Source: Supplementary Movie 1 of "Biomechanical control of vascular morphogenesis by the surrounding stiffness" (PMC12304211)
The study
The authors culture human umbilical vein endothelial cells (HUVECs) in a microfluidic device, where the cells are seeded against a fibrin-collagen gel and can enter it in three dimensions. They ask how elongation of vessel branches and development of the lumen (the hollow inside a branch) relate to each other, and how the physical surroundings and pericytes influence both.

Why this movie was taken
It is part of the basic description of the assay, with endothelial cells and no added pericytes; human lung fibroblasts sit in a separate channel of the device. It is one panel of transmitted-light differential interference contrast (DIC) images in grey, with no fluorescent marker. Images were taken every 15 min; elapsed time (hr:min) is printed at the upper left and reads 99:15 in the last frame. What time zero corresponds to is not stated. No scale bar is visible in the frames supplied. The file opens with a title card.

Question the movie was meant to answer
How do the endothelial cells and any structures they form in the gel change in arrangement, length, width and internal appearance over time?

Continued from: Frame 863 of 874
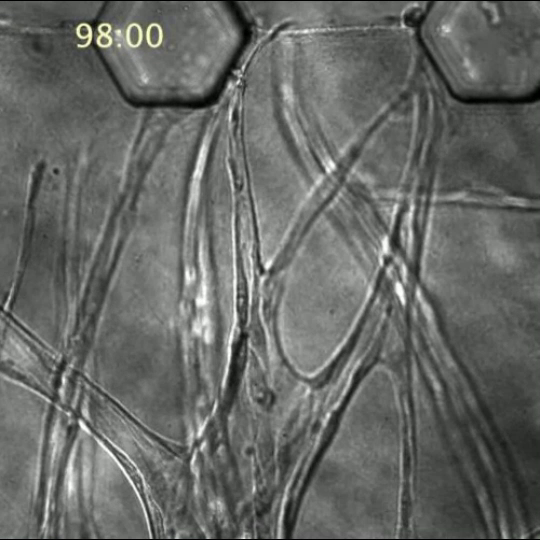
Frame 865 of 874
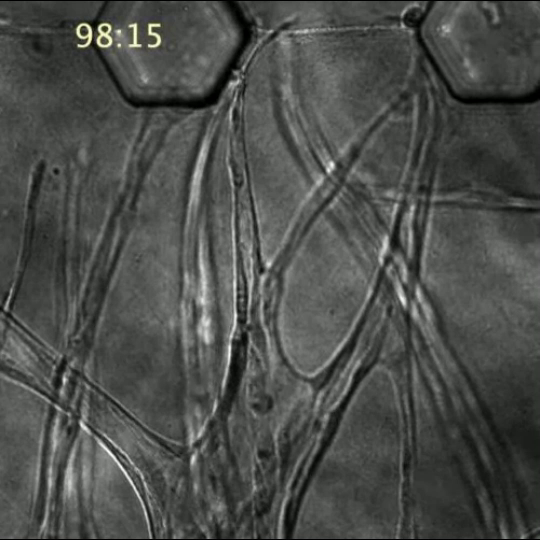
The endothelial network holds its layout over these 15 minutes. The branches around the right-hand anastomosis keep their junctions and paired walls, and the side branch and its neighbour still converge at the second post. Their changed brightness and edge sharpness come with a slight shift in focus and illumination, so they are not evidence of widening or hollowing.

The clearest activity is at the end of the old central stalk, where the curved process reaches slightly farther across the gel's far edge. Its leading cell is probably still probing, now beyond the gel between the posts, instead of joining a second branch.

In the trunk, rounded bodies stand out more darkly and at least one seems slightly displaced. This fits the slow movement seen before, but focus could account for much of it, and whether they lie within cells or in a lumen remains unresolved.

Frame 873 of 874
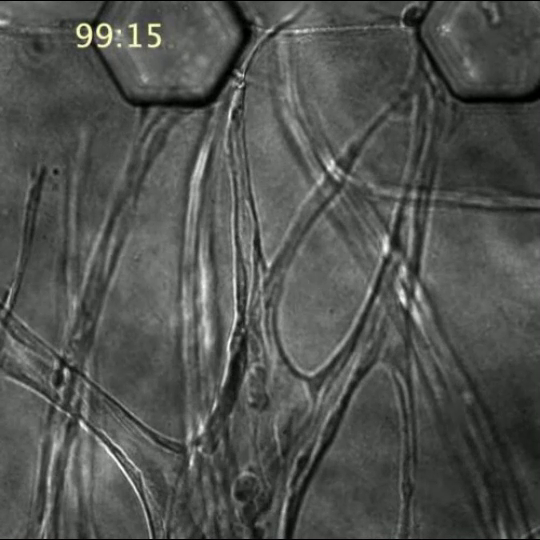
The endothelial cells are still extending protrusions and rearranging within the trunk in the last hour, so the network has not reached a fixed state. The curved process at the end of the old central stalk lengthens past the gel's far edge, mostly after 98:45, which supports continued probing; a second, very fine process leaves the same tip toward the far-right branch from 98:45. A faint, deeper sprout at the left also creeps forward, while the far-left knot's tip slips back slightly.

In the trunk, a cluster of small refractile bodies appears abruptly at 98:45, and by 99:15 it looks like one large rounded body with an inner outline; an elongated pair of bodies lies nearer the neck. These could be merging vacuoles, or rounded cells moving in or on the trunk, and a focus shift may sharpen them. An open lumen there stays unproven.

Across the movie, thin processes usually led and two-walled trunks followed, sometimes within hours, with frequent retraction and rerouting. Paired walls fit hollowing behind the tips, but DIC alone cannot confirm it.

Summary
Endothelial cells built branches by sending thin processes into the gel, then probably moving up behind them to form two-walled trunks. Branches already existed at 00:00. Several shortened early, and the central sprout was regrowing by 09:30. The deeper branch reached the first post by about 19:15, with paired walls following close behind. Smooth arcs linked the bases of the left and central sprouts by 09:45 and the central and right sprouts by about 18:15, probably as a shared trunk. From about 44:15 the post guided processes along its side. One arm of the right sprout reached toward its neighbours and withdrew by 51:45; the other arm then bridged to the short sprout by 52:45, probably as anastomosis. Processes rose from that junction by 54:30, and the resulting branch reached the second post by about 71:45. The far-right branch resumed its advance from about 56:00.

Withdrawal accompanied growth: the far-left loop opened at about 76:30, and by about 82:15 cells had pulled back from the straight line between the posts. That line was present from 00:00, so it is probably the gel's far edge rather than an endothelial cord. The old central stalk swelled by 85:15, yet was a smooth, two-walled branch by 98:00. Fibroblast factors, proteases and integrin-based traction probably support this growth, but the movie does not test them.

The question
Partly answered. The cells changed from a few mostly unbranched sprouts sharing a base at 38:15 (frame 385) to a branched network at 76:15 and 99:15 (frames 689 and 873). Length increased unevenly, with pauses and losses. Width rose mainly behind the tips, and not steadily: midway along the visible left branch the walls drew slightly closer between 13:45 and 38:15, roughly doubled their separation by 76:15, and changed little by 99:15 once a focus jump at 80:00 is allowed for. Inside, that branch became clearer, while the trunk kept rounded bodies and lengthwise lines. This suggests lumens develop while tips still extend, but DIC cannot confirm a lumen, and defocused branches limit width measurements. Frame 751 (84:00) is overexposed and unsuitable for judging interiors.

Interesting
1. The concave edge between the central and right branches stays almost still until about 38:15, then moves forward, faster from about 60:00 and continuing to 99:15. Neighbouring branches may merge from their bases, enlarging the trunk without tip growth. I am fairly sure of the advance, less of the mechanism. Membrane-labelled cells in 3D, with and without myosin inhibition, would test it.

2. The old stalk recovered after developing a swollen, granular segment and a narrow waist. Endothelial cells may repair failing branches, by re-spreading or replacing cells, instead of pruning them. I am confident of the shape recovery, not of its cause. Mosaic nuclear labels plus a cell-death reporter would distinguish survival from replacement.

3. Granular material drifted back toward the parent endothelium from about 77:15 to 79:45, then stalled; other granular clusters came and went in the trunk later. They could be debris in a lumen or cells moving within the trunk wall. My confidence in a lumen is low. Fluorescent dextran or beads added to the parent channel, with a podocalyxin apical marker, would show whether the space is open and connected.

